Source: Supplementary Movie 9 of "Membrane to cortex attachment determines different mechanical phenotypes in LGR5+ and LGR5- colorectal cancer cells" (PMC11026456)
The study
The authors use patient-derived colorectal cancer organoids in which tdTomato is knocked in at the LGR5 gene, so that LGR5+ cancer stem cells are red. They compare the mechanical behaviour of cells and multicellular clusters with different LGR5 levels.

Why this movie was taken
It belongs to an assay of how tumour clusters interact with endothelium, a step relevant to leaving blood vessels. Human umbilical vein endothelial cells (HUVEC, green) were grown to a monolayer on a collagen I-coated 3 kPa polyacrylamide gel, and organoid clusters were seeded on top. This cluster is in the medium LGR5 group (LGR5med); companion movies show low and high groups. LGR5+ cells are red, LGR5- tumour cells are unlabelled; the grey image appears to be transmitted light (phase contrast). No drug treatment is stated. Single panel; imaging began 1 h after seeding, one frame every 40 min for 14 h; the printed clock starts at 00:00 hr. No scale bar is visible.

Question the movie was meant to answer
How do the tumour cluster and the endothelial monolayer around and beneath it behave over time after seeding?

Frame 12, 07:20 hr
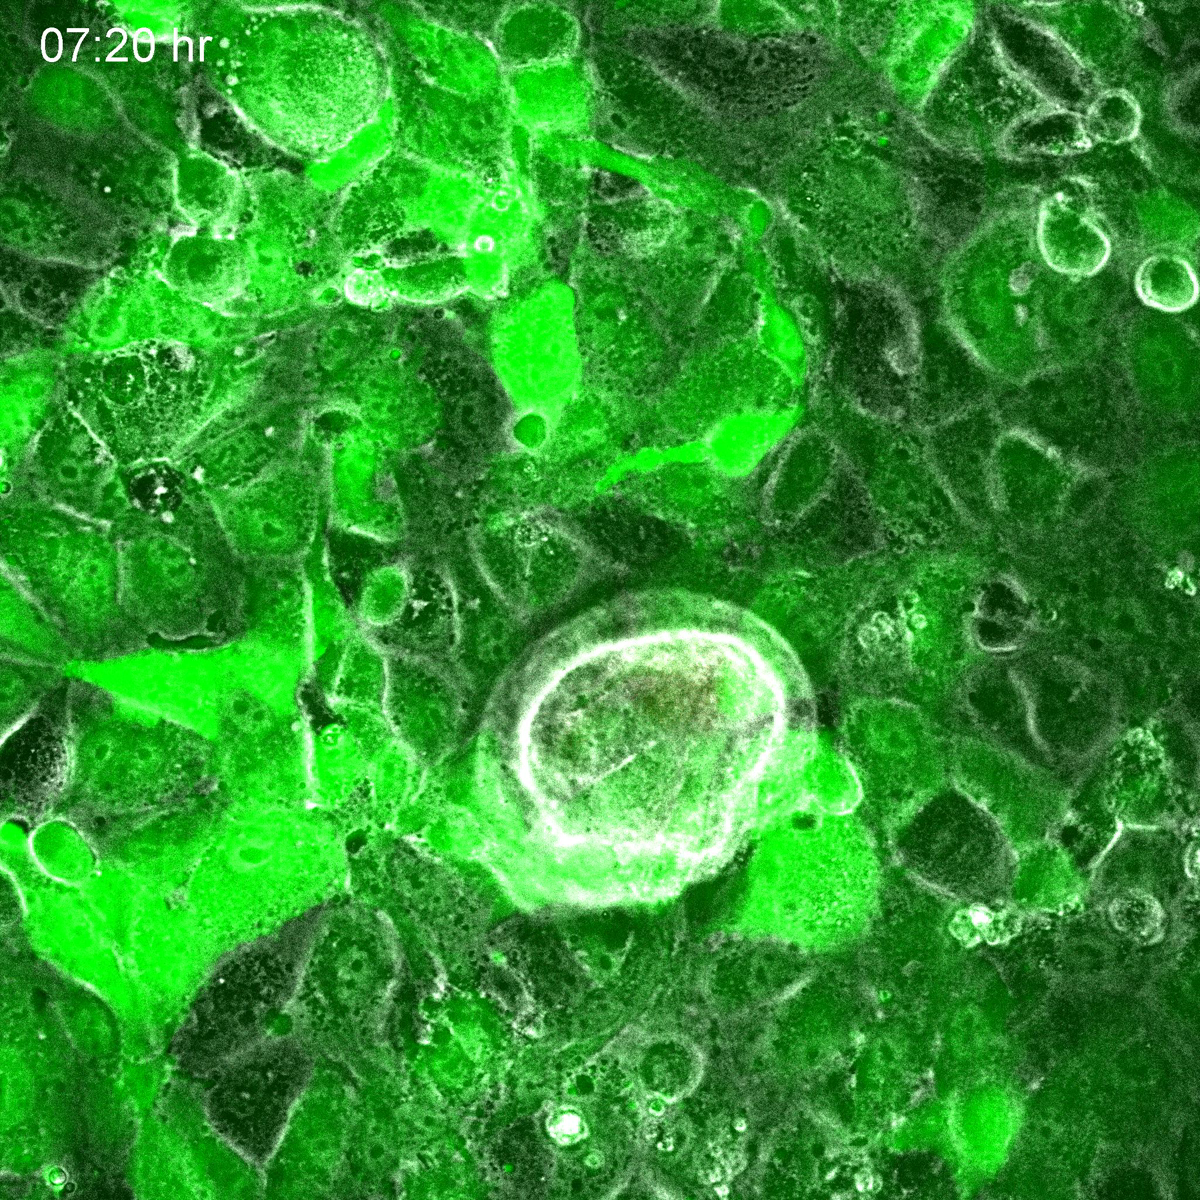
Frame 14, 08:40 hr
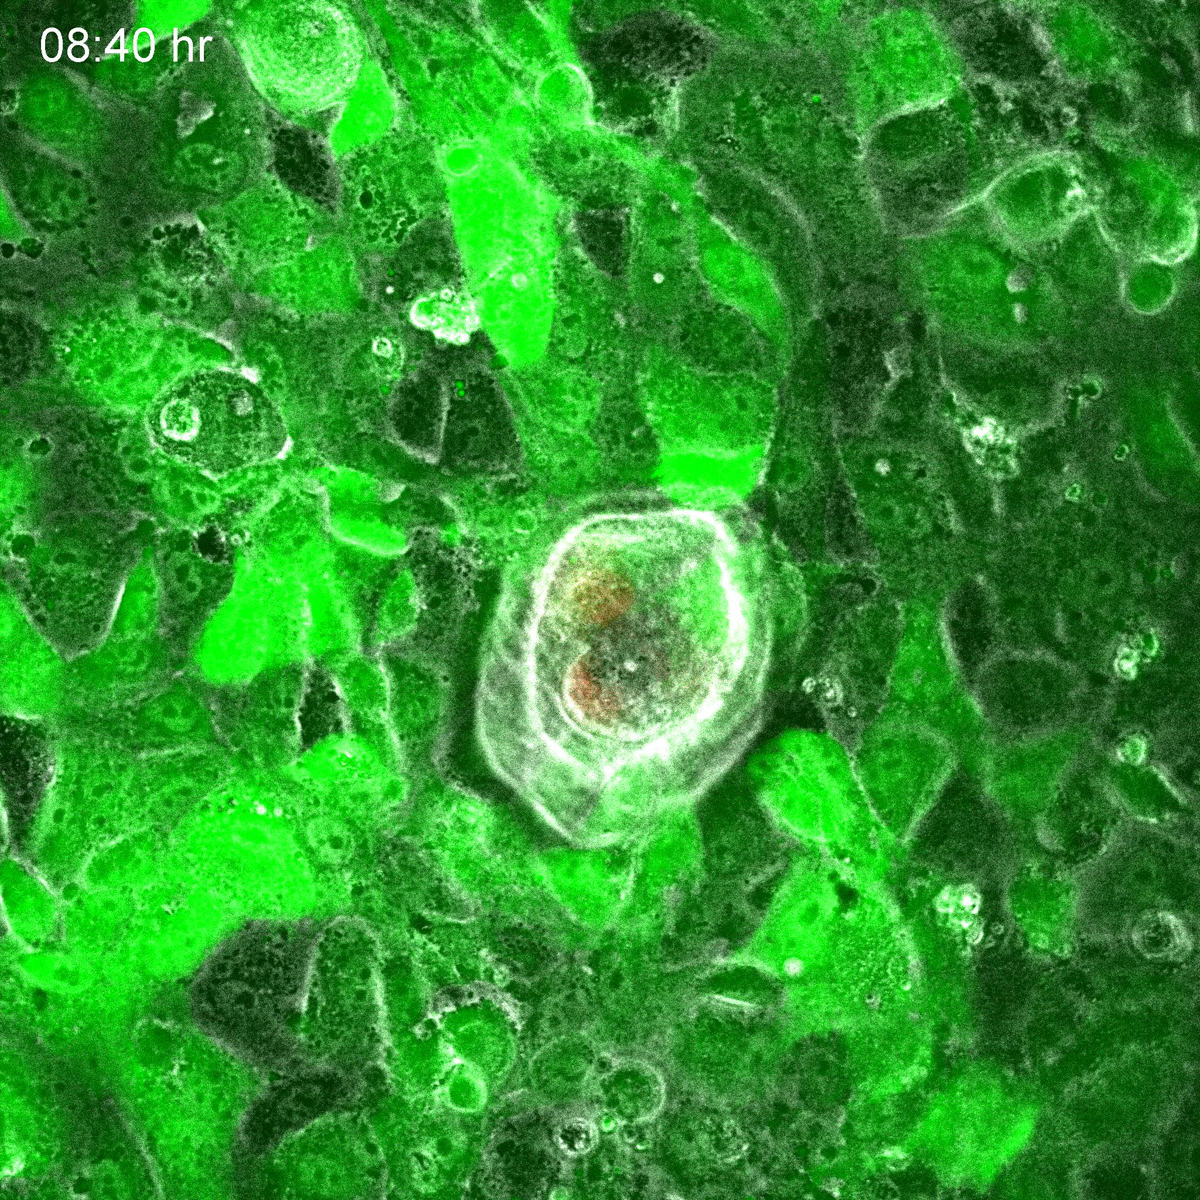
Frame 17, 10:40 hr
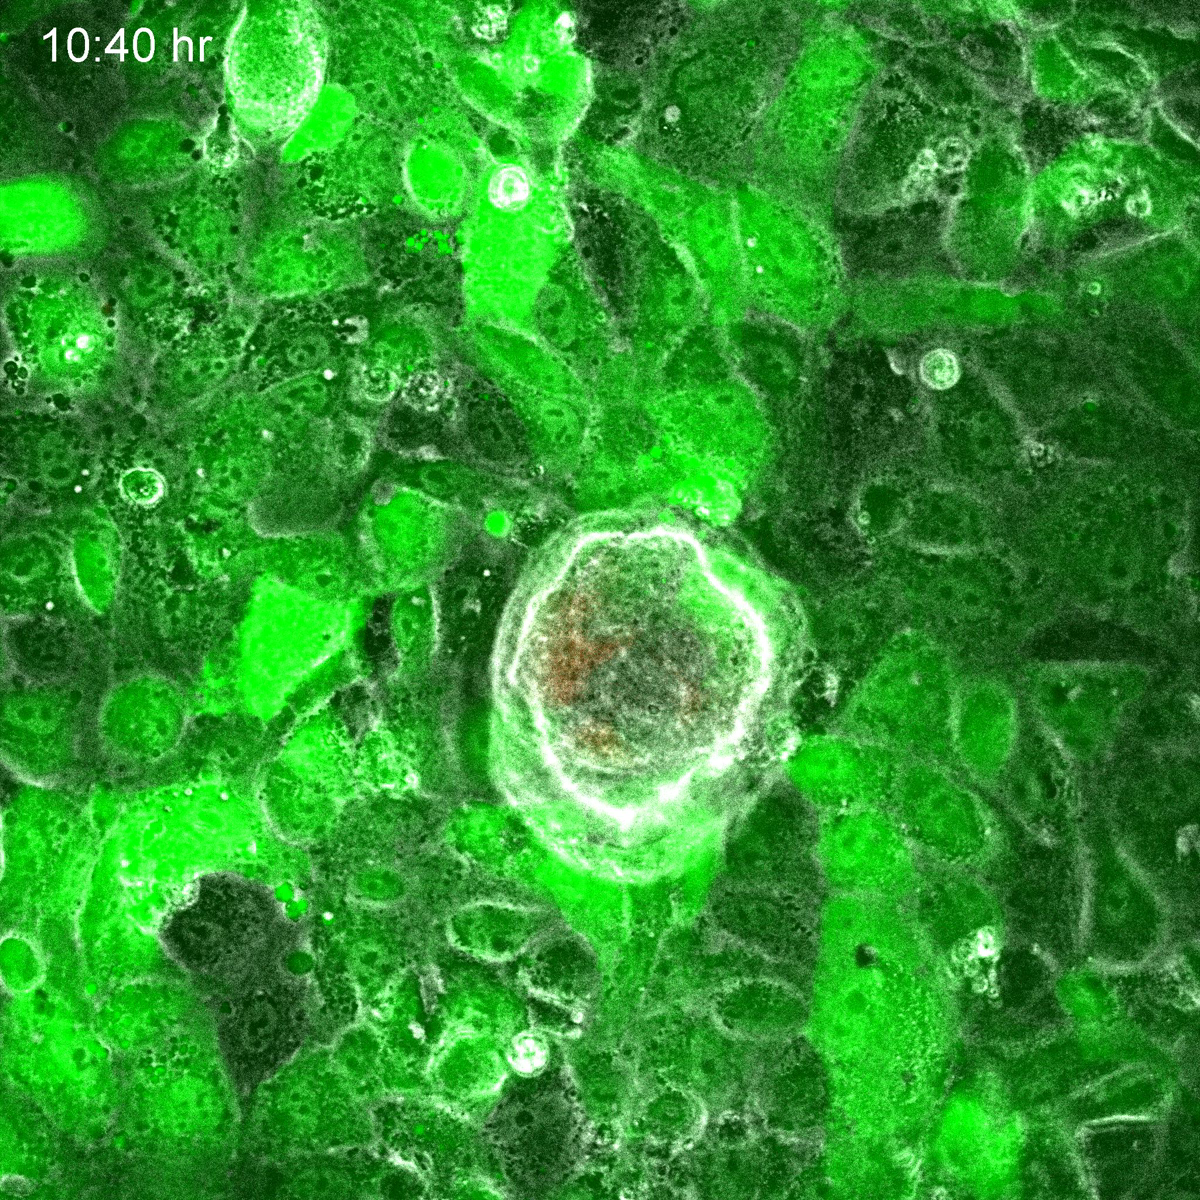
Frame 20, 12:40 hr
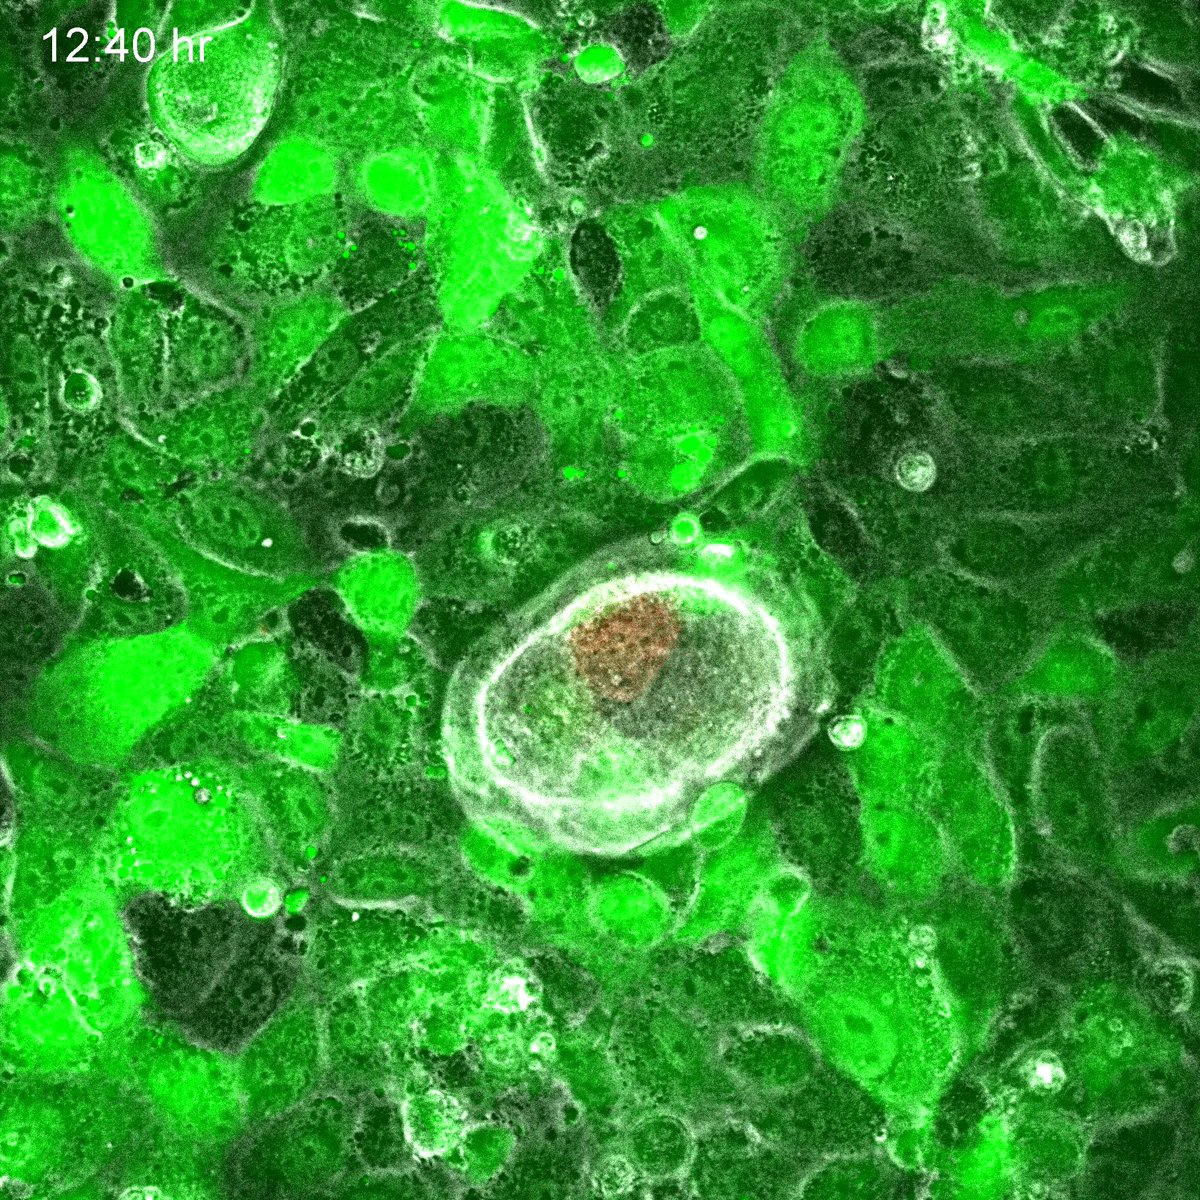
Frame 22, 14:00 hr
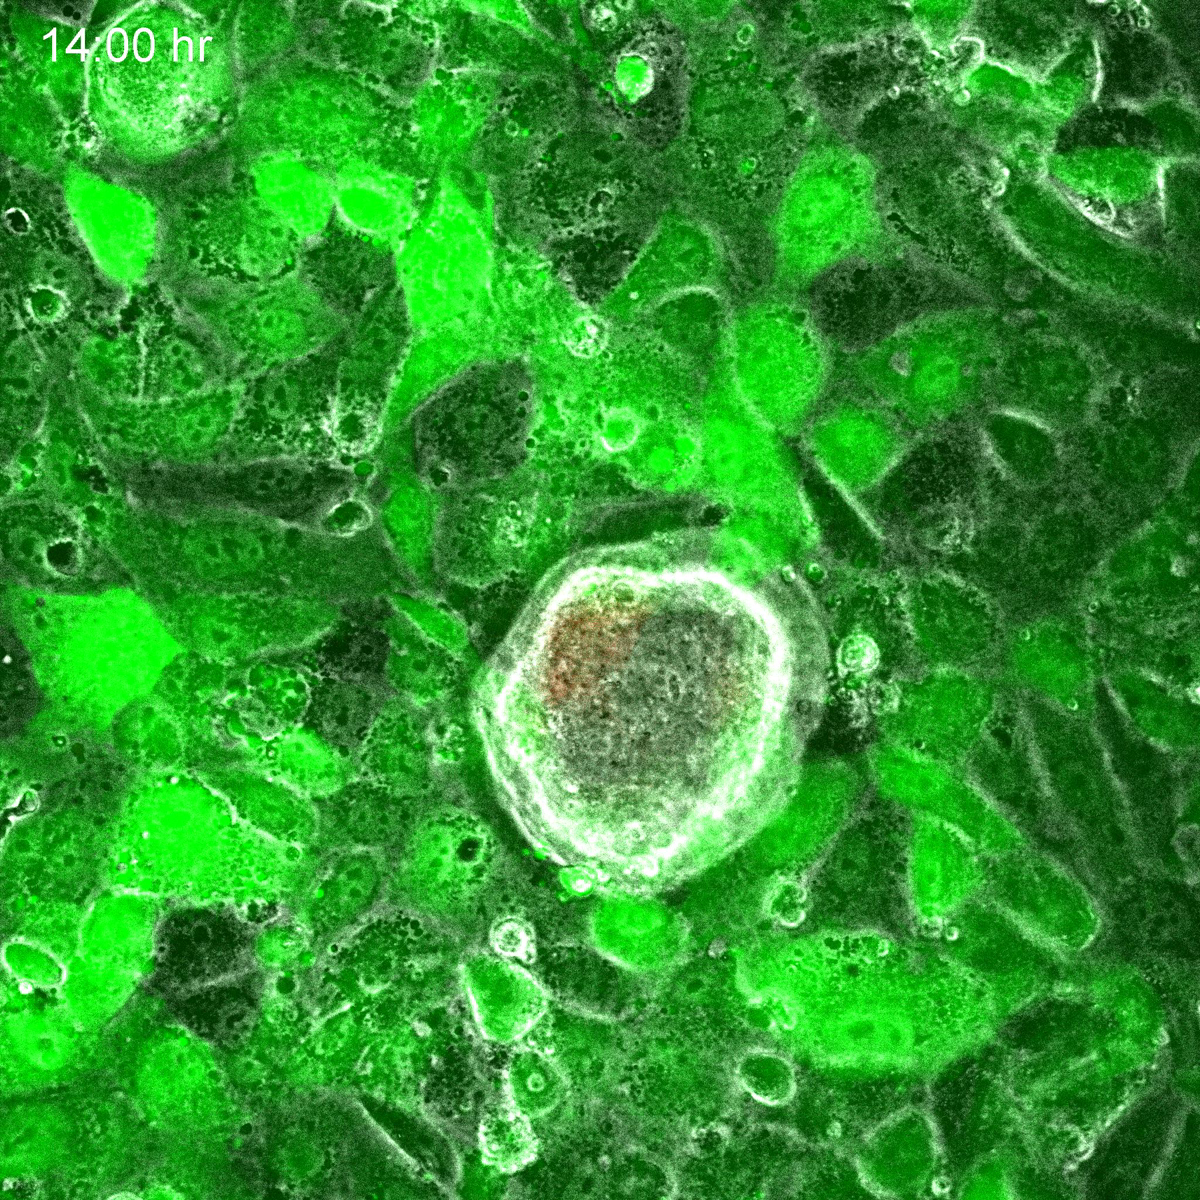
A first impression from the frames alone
The HUVEC-free window opens abruptly under the core, in step with sharpening of the LGR5-tdTomato patches, then grows in two bursts with a pause. Seen: HUVEC signal still overlaps the core at 07:20. At 08:00 a grey, HUVEC-poor area appears inside the core while tdTomato changes from diffuse glow to distinct patches. The area grows to 10:40, stays similar to 12:40, then expands again to 14:00, with the sheet closed around the outside. Inference: tumour cells insert into the endothelial plane in steps, perhaps whenever a junction fails, instead of spreading steadily outward. A slow phase followed by an abrupt opening under a still-domed cluster would suggest a threshold in adhesion or junction failure. The paper probably describes clearing itself; the stepwise timing is the less expected part.

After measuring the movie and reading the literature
Hole opens in vessel-lining cells under tumour cluster
In one tumour cluster, a hole in the vessel-lining cell layer becomes visible beneath it at 8 h together with sharply focused stem-like tumour cells and then grows unevenly; the paper already outlines this hole, and growth in distinct steps is not shown.

A tumour cluster sits on a green endothelial sheet. Does a hole open abruptly beneath it and grow in bursts? The limits come first: this is one cluster, sampled every 40 minutes, without a junction label or side view. Junction failure and an adhesion threshold cannot be tested here.

A hole does appear. After colour separation and exclusion of the bright phase ring, there is no contiguous low-green window at 04:40-07:20. There is one of about 314 um2 at 08:00 and about 676 um2 at 08:40. It stays put on the gel while the cluster moves 15 and 23 um, with steady stage and focus. How abrupt is it? At 05:20 and 06:00, 92-97% of its footprint was measurable and brightly covered. At 06:40 and 07:20 only about half was measurable, and that half was already dimmer. The opening is therefore bracketed strictly between 06:00 and 08:00, probably nearer the end.

Red sharpens in the same frame: normalised edge gradient 0.065 to 0.106. Given the confocal microscope, I infer that LGR5+ cells reached the imaged plane. But the cluster also reorients, and the LGR5-high movie shows no such jump (0 of 1), so the timing does not show cause.

A dim endothelial cell covered at 02:40-04:00 makes a false window, a warning that low green is not always a gap. The earlier bright cover, growth to almost 2000 um2 and the authors' own outline favour a true gap at 08:00.

"Two bursts with a pause" is only partly right. At 12:00 the area falls by 19-29% at all nine thresholds, with 283 um2 re-covered against 53 um2 gained; it then expands. With ten points, steps cannot be separated from irregular growth. The LGR5-high window also grows unevenly, but above 900 um2 it never loses more than 10% net in the frames measured (1-16). In the LGR5-low movie dark patches come and go and the cluster leaves. So a lasting window is seen in 1 of 2 companion movies.

The source paper already shows this gap: Fig. 4b outlines it in this cluster at 8 h, and Fig. 4d-f quantify gap incidence, timing and 8 h area. Supplementary Fig. 2 adds the monolayer's VE-cadherin, cluster sizes and tdTomato groups, but no growth curve. Melanoma cells intercalating at endothelial junctions and spheroids clearing mesothelium are known analogues.

The opening is real and reported. What remains is an uneven trajectory with one partial re-closure in one cluster, needing many clusters, faster imaging and a junction label.

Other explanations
1. Dim or unlabelled HUVEC passing under the cluster (about 12% for frame 13). For: exactly this gives a false window of about 90-220 um2 at frames 5-7 (floor 48-50, gone by frame 8), and Movie 8 shows passing dark patches. Against: the footprint was brightly covered at 05:20-06:00, the window then grew about sixfold, and the authors call it a gap. Not excluded for the half hidden at 06:40-07:20.
2. Focus or plane shift (about 5%). For: red sharpens at once. Against: steady background texture.
3. Tumbling brings the LGR5+ side down (about 40% as the cause of the red change). For: reorientation and 15 and 23 um moves at frames 12-14; no red-sharpness jump in Movie 10. Compatible with a gap, so coincidence does not show cause.
4. Irregular smooth growth plus HUVEC movement rather than steps (about 60%). For: irregular increments, a reversal, and in Movie 10 also uneven growth (2458, 2413, 2392, 2573 um2 at frames 11-14, with gains and losses balanced). Against: the late rise survives all thresholds.

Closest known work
Nearest: PMC11026456 (source paper, opened). Same cluster, same gap at 8 h, same conclusion that clusters open gaps; differs only in having no growth curve. What is left as new is the uneven area trajectory and one partial re-closure, in one cluster.
PMC4266671 (opened, passages): uveal melanoma cells intercalate into endothelial monolayers on hydrogels, exclusively at endothelial junctions; same insertion idea, but single cells and no gap growth curve seen.
PMC12110144 (opened, passages): endometriosis and ovarian cancer spheroids clear mesothelium; measured at 0 and 24 h only.
PMC6769856 (opened, passages): KRT14+ cells lead mesothelial clearance by ovarian spheroids; real-time readout is impedance.
PMC5861143 (search result only, not opened): breast spheroids breaching lymph endothelium.

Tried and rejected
Stage drift, defocus and global intensity change. Window as a shadow carried by the cluster. One-frame abruptness as a strict claim (narrowed to 06:00-08:00 after the footprint visibility test). Red sharpening as a general marker of opening (0 of 1). Re-closure as a general feature (0 of 1 over 900 um2; Movie 10 shows an earlier 645 to 379 um2 fall at frames 3-4, but its small early window is ring-contaminated and not counted). Linear and quadratic fits for steps: ten points, inconclusive. All-pixel area count contaminated by the ring, replaced; a check crashed and was redone.

